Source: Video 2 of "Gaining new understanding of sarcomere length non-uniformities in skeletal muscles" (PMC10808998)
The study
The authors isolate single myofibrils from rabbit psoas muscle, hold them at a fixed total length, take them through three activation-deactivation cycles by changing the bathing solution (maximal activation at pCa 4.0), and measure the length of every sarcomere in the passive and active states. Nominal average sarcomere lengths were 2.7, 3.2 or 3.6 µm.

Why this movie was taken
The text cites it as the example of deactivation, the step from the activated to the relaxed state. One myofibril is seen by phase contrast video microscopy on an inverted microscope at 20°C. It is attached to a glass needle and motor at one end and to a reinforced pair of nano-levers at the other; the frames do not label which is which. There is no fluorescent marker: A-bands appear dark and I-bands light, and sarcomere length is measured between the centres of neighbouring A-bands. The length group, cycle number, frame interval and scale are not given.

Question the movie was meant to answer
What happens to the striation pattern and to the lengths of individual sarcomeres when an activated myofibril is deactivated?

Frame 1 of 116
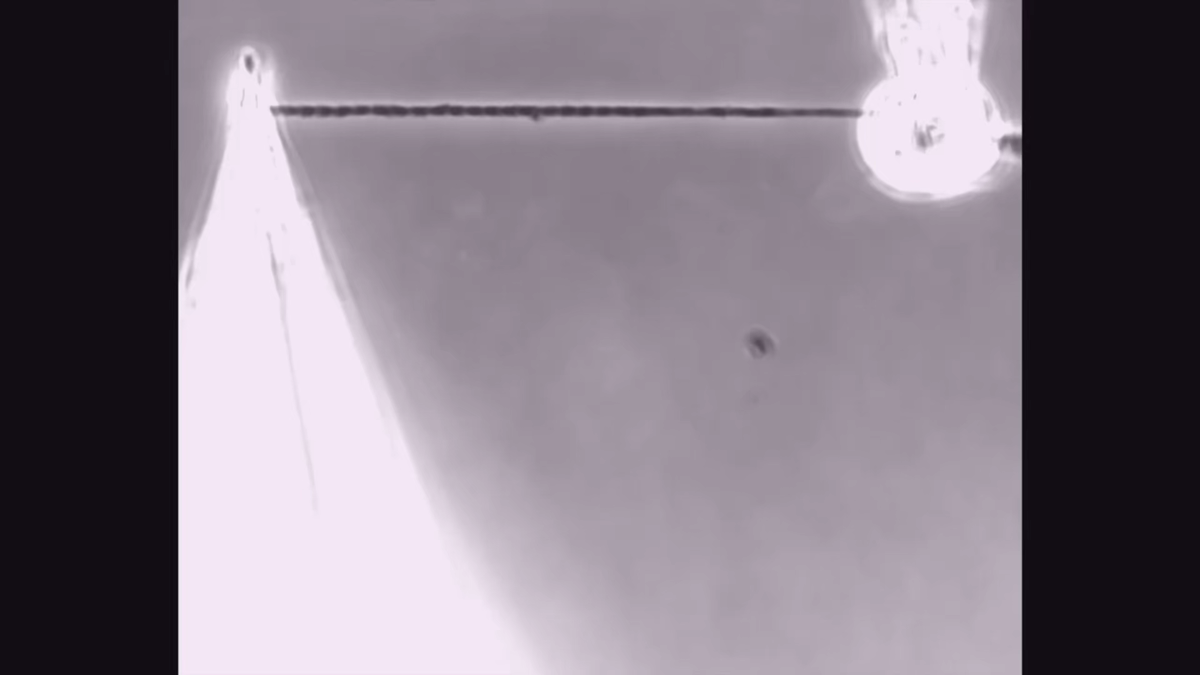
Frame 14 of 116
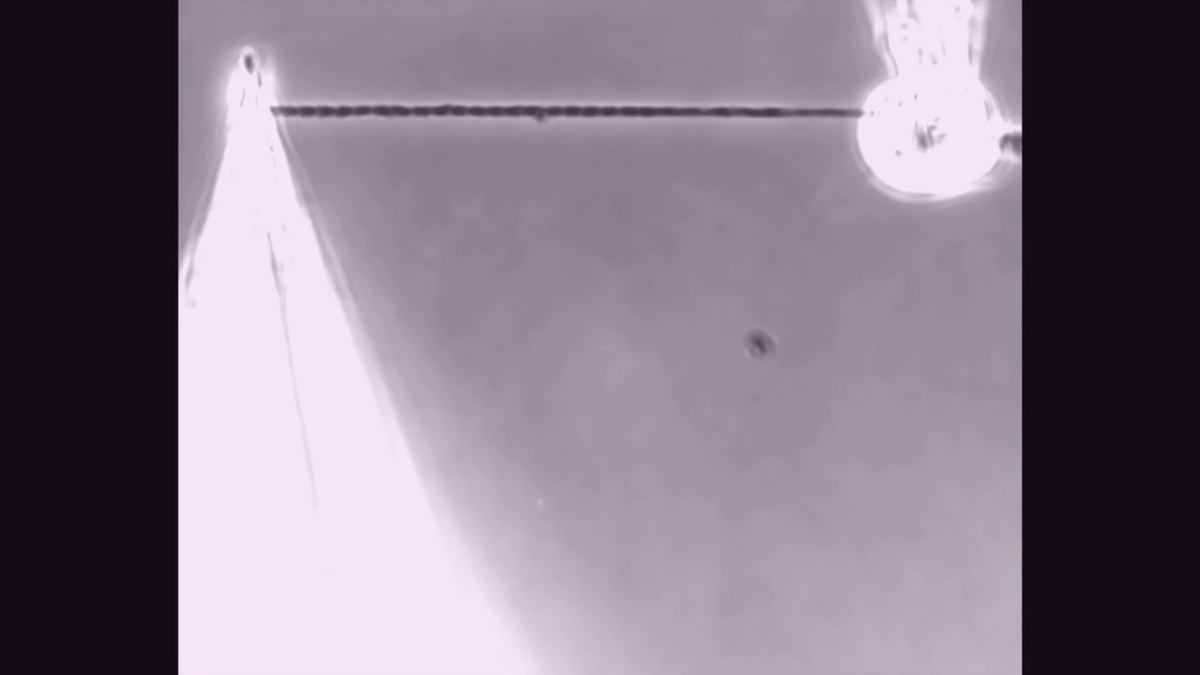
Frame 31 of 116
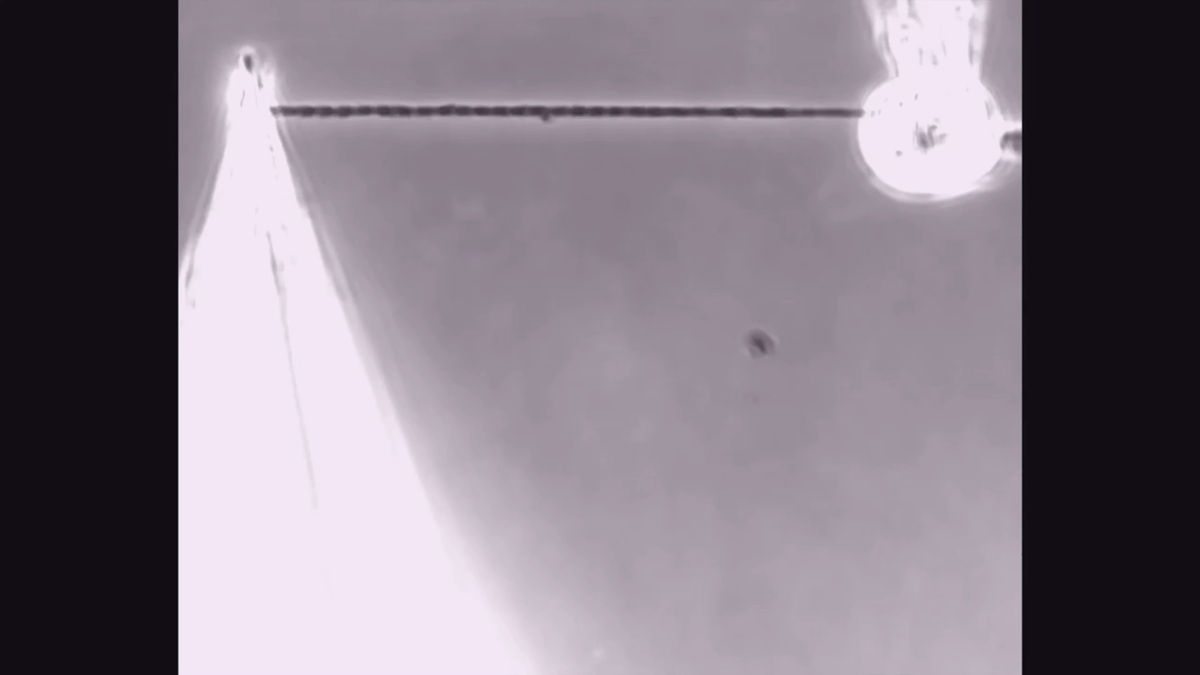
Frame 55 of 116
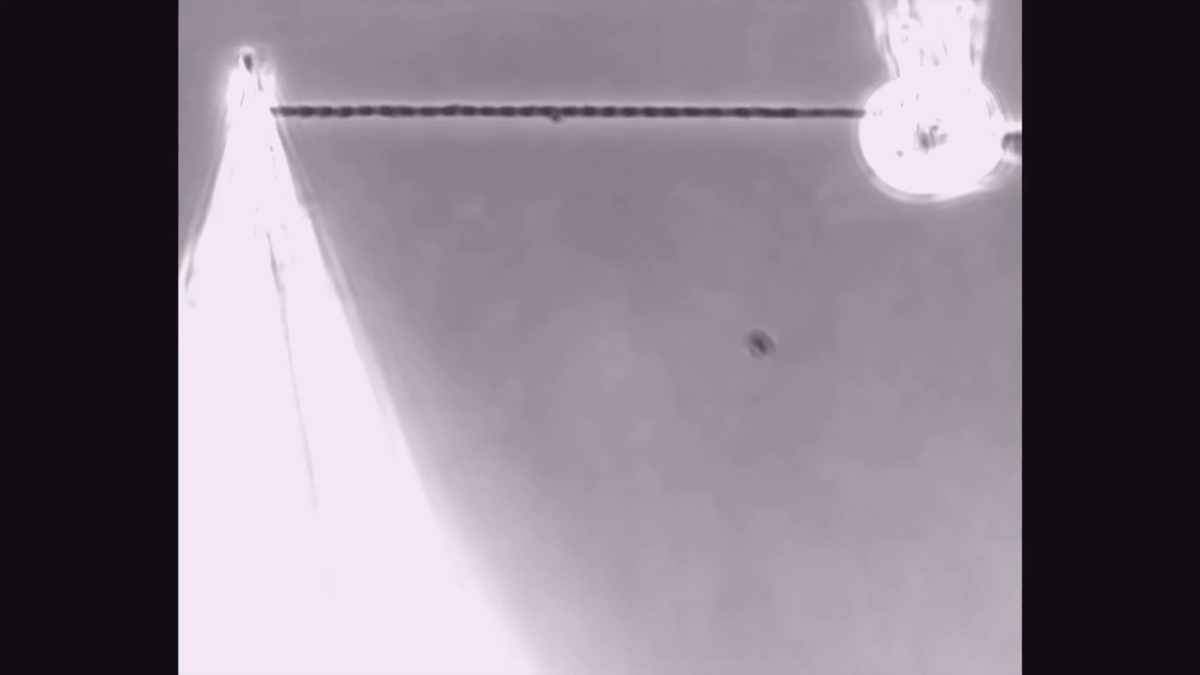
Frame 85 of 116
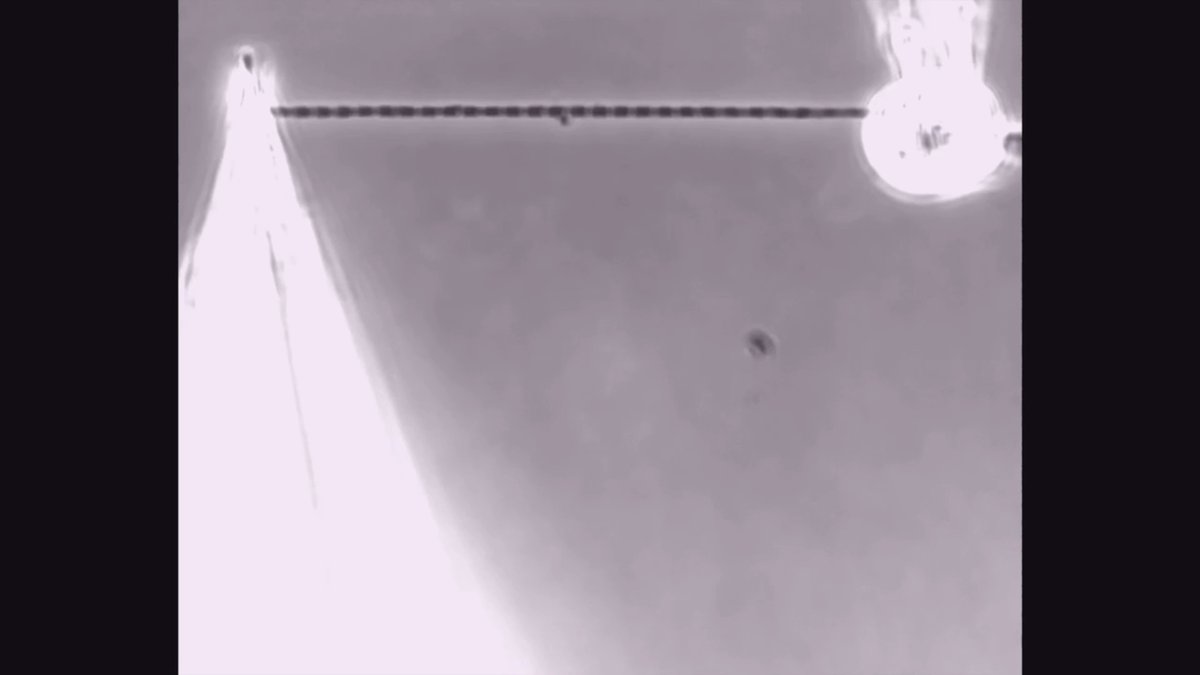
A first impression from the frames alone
The deactivation example is probably the activation recording played backwards. My notes found that this footage matches the paper's activation clip frame for frame in reverse, including a drifting bath speck. The present frames agree with this but do not prove it: movement is slow from frame 1, fastest in the middle to later part, and stops in an even resting pattern, and no sarcomere gives suddenly. Other work describes myofibril relaxation as nearly isometric at first, followed by abrupt sarcomere give. If the clip is reversed, the smooth recovery and the apparently perfect return of lengths say nothing about relaxation. This concerns only the illustrative clip. The paper's measured lengths may come from genuine recordings.

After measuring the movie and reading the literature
Published "deactivation" movie is the activation movie reversed
The supplementary movie offered as a muscle myofibril relaxing is, through all of its moving part, the same recording as the movie of it activating, played backwards, so it shows nothing about how relaxation proceeds.

A relaxing myofibril can teach us something only if we see it relax. Video 2 is cited as the example of deactivation and shows a crowded, uneven striation pattern spreading back into even bands. Is this a second event, or the activation movie turned round?

First, what does not support it. The last part of the clip, frames 91-116, hardly moves, and none of its 25 step-by-step comparisons picks out the mirrored frame. I leave that stretch out. No original recording or file metadata were available.

For frames 1-90 it is the same event. Striations alone would not settle this, because activation and relaxation might follow similar paths. Things unrelated to muscle do. A bright speck crosses the bath; in frames 2-33 its position matches the mirrored Video 1 frame within three pixels in 32 of 32 frames (median one pixel), and a shift of one frame raises the median to more than ten. Faint background changes agree too: in 88 of 89 steps the best opposite-sign partner among all steps of Video 1 is the exact mirrored one. The right-hand holder moves in mirror image. One Video 1 frame is skipped at the start.

Compression shows which way the copy went. Both files refresh at steps 30, 60 and 90. Video 2 has three further jumps, at 25, 55 and 85, where 3 of 3 Video 1 refreshes land when reversed, with opposite sign; 0 of 3 Video 2 refreshes appear in Video 1. Footage already compressed in Video 1's order was therefore reversed and compressed again. That this is also the true order is inferred: the clip begins at rest, then moves. A flip before the first compression is untested.

The first reader's supporting argument, that recovery without sudden give looks unlike relaxation, is weaker. A review describes an isometric phase and then the give of a few sarcomeres, but here time scale and force are not given and the blurred bands cannot be tracked reliably.

What follows is limited to this movie. Its perfect return to even bands is true by construction. The paper's conclusions rest on steady-state lengths, and the passive lengths change from cycle to cycle, which reversed footage could not supply. No figure plots a deactivation time course. The text and supplements examined do not disclose the reversal, and I found no correction. Intent cannot be judged from pixels. This is a faulty illustration, not a biological finding.

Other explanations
1. A separate genuine deactivation retracing the activation path. For: the paper finds most sarcomeres return near their passive length. Against: a bath speck (32 of 32 within 3 px), background steps (88 of 89) and keyframe scars (3 of 3) cannot retrace. Probability <0.005.
2. Video 1 is the copy and Video 2 the genuine deactivation. Against as a direct copy: 0 of 3 Video 2 refreshes appear in Video 1, about 0.005. As an upstream flip before any compression: about 0.06, untested; against it, Video 1 begins at rest.
3. Match produced by static background and shared keyframes. For: raw differences are dominated by keyframes. Against: the moving features match only mirrored, with shifted and same-index controls failing. Probability <0.005.
4. The still tail (frames 91-116) was padded or played otherwise. For: 0 of 25 steps match and partner correlation is weakly positive. Against: no duplicate frames, and long-lag change weakly in the reversed sense. About 0.1; it would not change the result for frames 1-90.
5. The first reader's supporting argument, smooth recovery without sudden give: not used, because time scale, force and reliable tracking of the blurred bands are missing.

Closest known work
Nearest opened: PMC10808998, the source paper, which presents the two movies as activation and deactivation. Same: the footage. Left as new: that the second is the first reversed.
PMC7932984 (opened at the passages on relaxation): review, mainly cardiac; sarcomeres stay isometric during slow force decay, then a few suddenly give. It says what a real relaxation should show; it does not concern this recording.
PMC4821266, PMC7235410 (abstract openings only): sarcomere length non-uniformity; no movie issue there.
PMC13558592, PMC12846185 (abstract openings only): general detection of duplicated or tampered video; same kind of method, different material.
Two searches for a correction or comment returned none; that does not prove none exists.

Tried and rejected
Raw whole-frame best match: clusters on keyframes 91, 61, 31, 1; replaced by profiles, trackers and frame differences. First tracking script failed on a library argument and was rewritten. Tail test: failed, 0 of 25 steps, partner correlation +0.10 against about zero for all pairs, single-step holder r = -0.27; unexplained, so the tail is left out of the main claim. Band tracking of Video 1 slips in the blurred late frames (negative spacings), and the largest main spacing jump (6.6 px near frame 8) lies where tracking is unstable (a check plot), so I make no claim about sudden single-sarcomere give. Simple 116-i pairing is wrong for main frame 1, which is Video 1 frame 116. Container metadata were not available.

